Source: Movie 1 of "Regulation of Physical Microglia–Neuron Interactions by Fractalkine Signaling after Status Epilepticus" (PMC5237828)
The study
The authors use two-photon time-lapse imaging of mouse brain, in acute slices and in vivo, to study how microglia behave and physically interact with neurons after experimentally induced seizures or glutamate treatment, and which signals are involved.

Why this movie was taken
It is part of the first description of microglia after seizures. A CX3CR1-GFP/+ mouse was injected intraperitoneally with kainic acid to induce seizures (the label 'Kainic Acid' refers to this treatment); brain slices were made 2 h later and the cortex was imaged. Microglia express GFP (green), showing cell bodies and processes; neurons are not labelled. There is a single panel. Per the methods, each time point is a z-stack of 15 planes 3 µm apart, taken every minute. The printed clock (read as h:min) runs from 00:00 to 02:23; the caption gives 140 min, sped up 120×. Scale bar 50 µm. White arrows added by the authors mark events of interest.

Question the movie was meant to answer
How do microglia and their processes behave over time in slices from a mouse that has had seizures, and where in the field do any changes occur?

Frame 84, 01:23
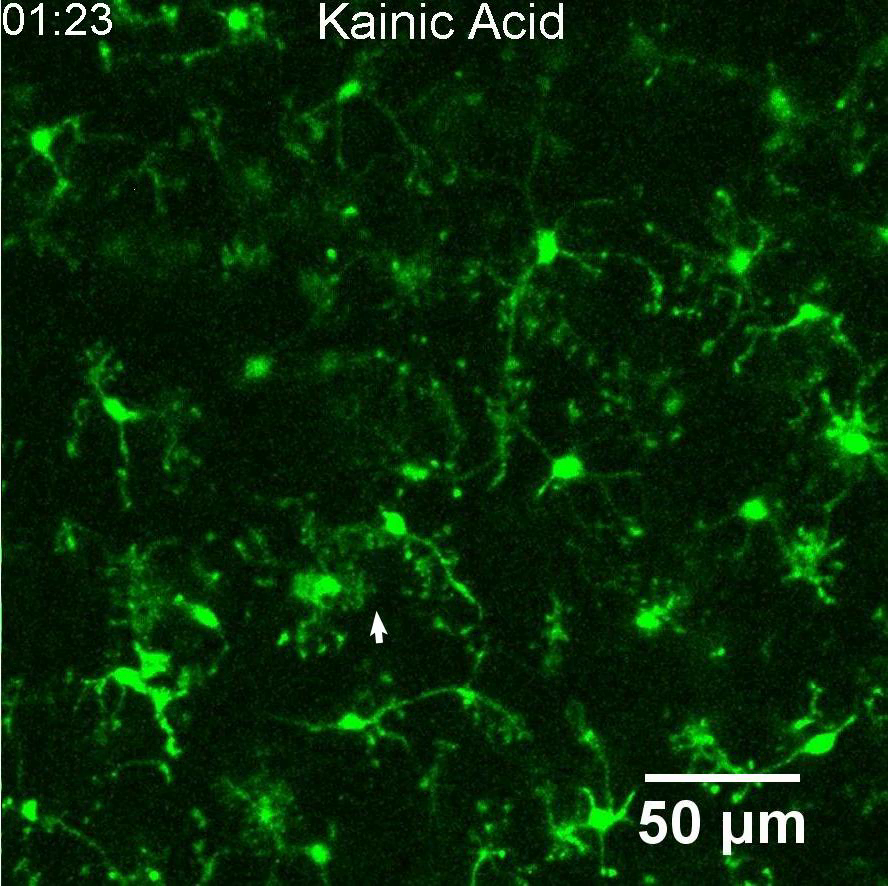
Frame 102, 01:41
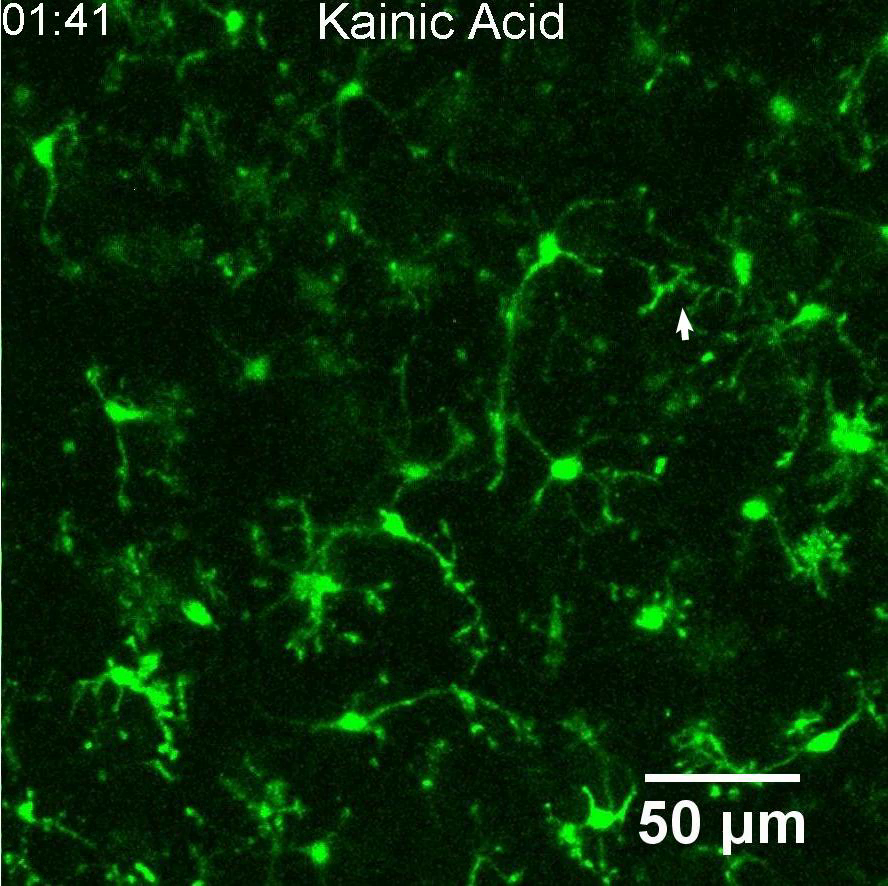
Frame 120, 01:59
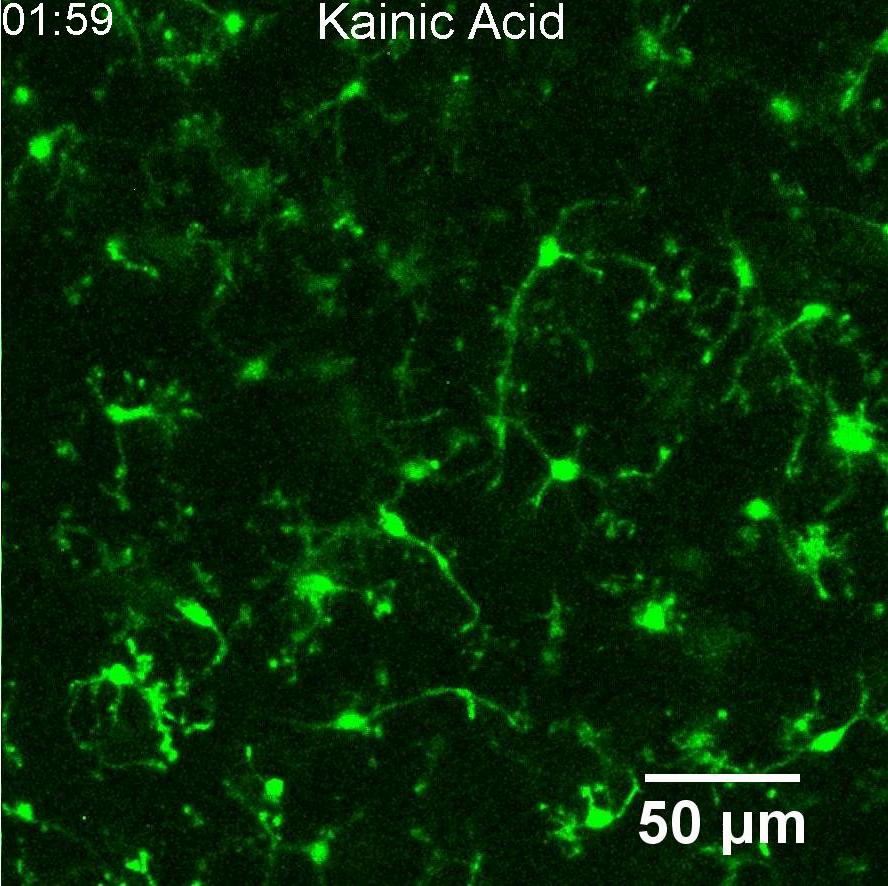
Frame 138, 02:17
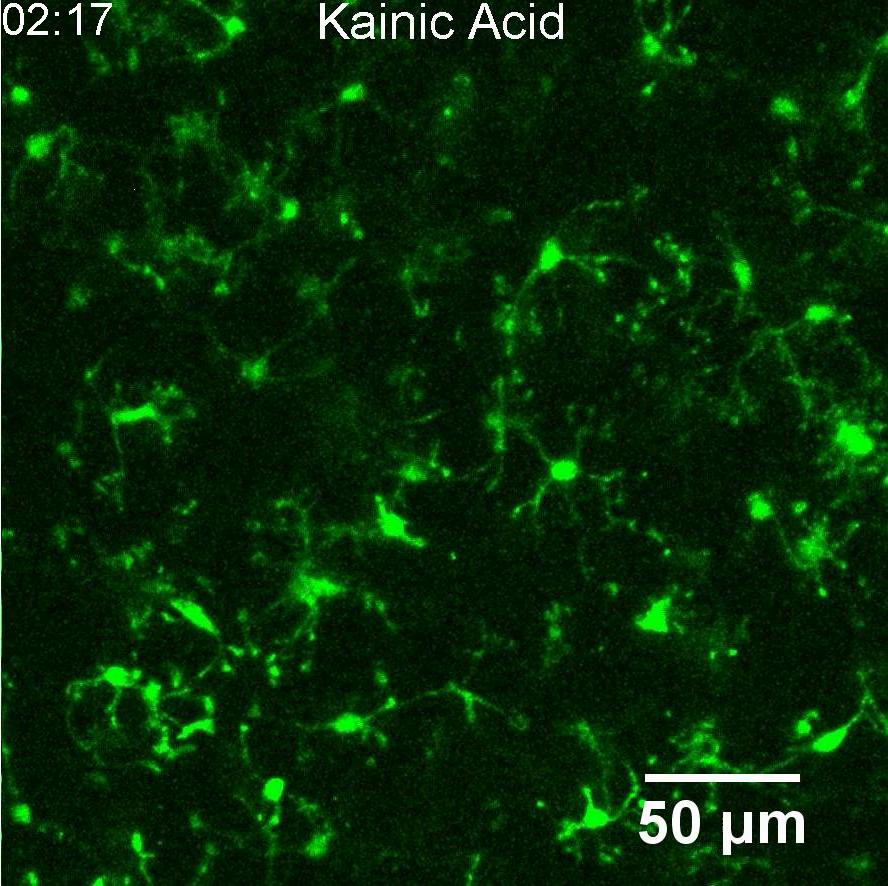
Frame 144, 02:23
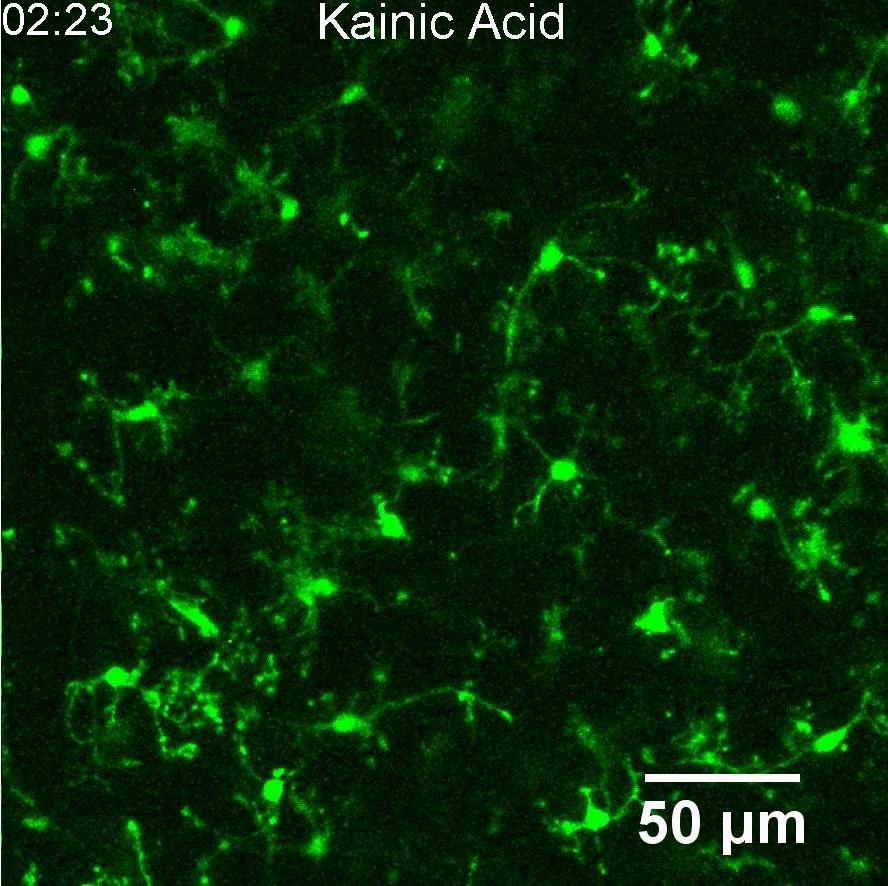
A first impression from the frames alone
The same small spot is targeted twice, half an hour apart, with different participants. Seen: twigs of the bushy cell and a branch of the central pair form a knot at 01:31-01:32. The central pair's branch leaves, and the bushy cell's tips gather again at 01:58-02:03 within about 5 µm. Inference: one structure may release a chemoattractant repeatedly, or the first contact may leave a sticky or primed patch on the bushy cell's tips. The second event lacks the neighbour, which may mean a weaker cue or a purely cell-autonomous recondensation.

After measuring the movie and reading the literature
Same microglial branch bunches up twice nearby
In one brain slice after a seizure, one microglial branch forms a knot with a neighbour's branch, loosens, and about half an hour later bunches up alone 5 µm away; repeats this close are no more frequent in the movie than moving tips on anchored branches would give.

The test that matters came out against the proposed meaning. Of 91 tip compactions above score 50 in this movie, 16 have another within 5 µm and 12-60 min. Moving each event at random among tip signal seen nearby in surrounding minutes gives 19 (95% range 11-26), so such repeats are as frequent as anchored, moving branches would produce. Tests of depth, of neuronal activity, of ATP and of P2Y12 block at this site cannot be run on a projected, single-label movie.

What is seen is sound, for one pair of knots. At frames 91-93 twigs of the bushy cell and of a neighbour meet under the authors' arrow. The neighbour withdraws by frame 94 and does not return. The bushy cell's part opens into two or three beaded tips on a single stalk, and at frames 118-124 these bunch again. The peaks are 28-30 min and 4.9 µm apart, with far smaller field drift.

"The same spot" is too strong. The knots cover 18 and 23 µm² and share 3.4 µm². The second focus was empty during the first event and had held a parked tip for about a quarter of an hour before the second. Between events 60-65% of the tuft's signal already lay within 4.9 µm of the first knot.

Some measurements point the other way. Repeats exceed uniform placement, and at score 40 a 7 µm jitter too (69 pairs against 23-44). That excess vanishes against the anchored null (89 expected, range 69-109), which is conservative because it can draw on the partner event's own signal. Gap signal rises 2.7-fold into the second knot, suggesting active gathering or a focus change. Of four author-arrowed foci, only this one has a later compaction above score 40 within 5 µm.

My reading, an inference, is that a persistent tuft recondenses beside its first convergence. A twice-active neuronal source stays possible: convergence depends on P2Y12, and Kato and colleagues described a stimulated axon repeatedly wrapped by processes. A single participant is no evidence for a weaker cue, since the authors' definition includes one-cell events. 

The paper arrows the first knot, leaves the second unmarked and reports no repeat statistic in the text searched or in Figures 1, 3, 5, 6 and 8. The 2015 paper defining the phenomenon was unavailable. Interest is low.

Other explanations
1. One neuronal structure releasing ATP twice, the second time more weakly. For: convergence events need P2Y12 in the paper; repeated wrapping of one axon was described by Kato. Against: no excess over the anchored null, foci barely overlap, no neuron or ATP imaged. About 8%. 2. Two separate cues 5 µm apart. For: distinct foci, real second gathering with signal rise. Against: no target label. About 7%. 3. Sticky or primed tips. Against: tips separate for about 20 min between events; otherwise not distinguishable from anchoring. About 3%. 4. Projection or focus artefact. For: 3 µm steps, projected stack, signal rise could be refocusing. Against: tips converge stepwise over several frames in both events. About 2%. Depth separation, the reader's first refuter, cannot be tested in a projection.

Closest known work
Nearest opened: PMC4916329, Kato 2016 (passages read): legend of its Movie 1 describes a swollen axon 'repeatedly wrapped by microglial processes'. Same: repeated gathering at one place. Differs: axon labelled and stimulated; here no target is seen and the participants change. PMC5237828 (opened): same movie and event class, repeats not treated. PMC8128155 (passages read): review of process convergence, nothing on repeats in passages read. PMC4717304 (abstract only): processes periodically contact synapses. Eyo 2015 (PMC4323526) not available. Left as new: only the description of one unmarked second bunching in this movie and the count that such repeats are ordinary.

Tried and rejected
Hot-spot reading: apparent excess over uniform and jitter nulls disappears against the anchored null. First local measure was contaminated by the white arrow and redone with it masked. Two runs of the repeat test returned nothing. The detector scored both knots (62.4, 62.5) and two other author-arrowed regions (48, 59) but a third only weakly (16), so it misses faint events; lower thresholds pick up ordinary tip motion, and 12 of 91 events above 50 lie within about 6 µm of a soma. Drift and repeated frames rejected.

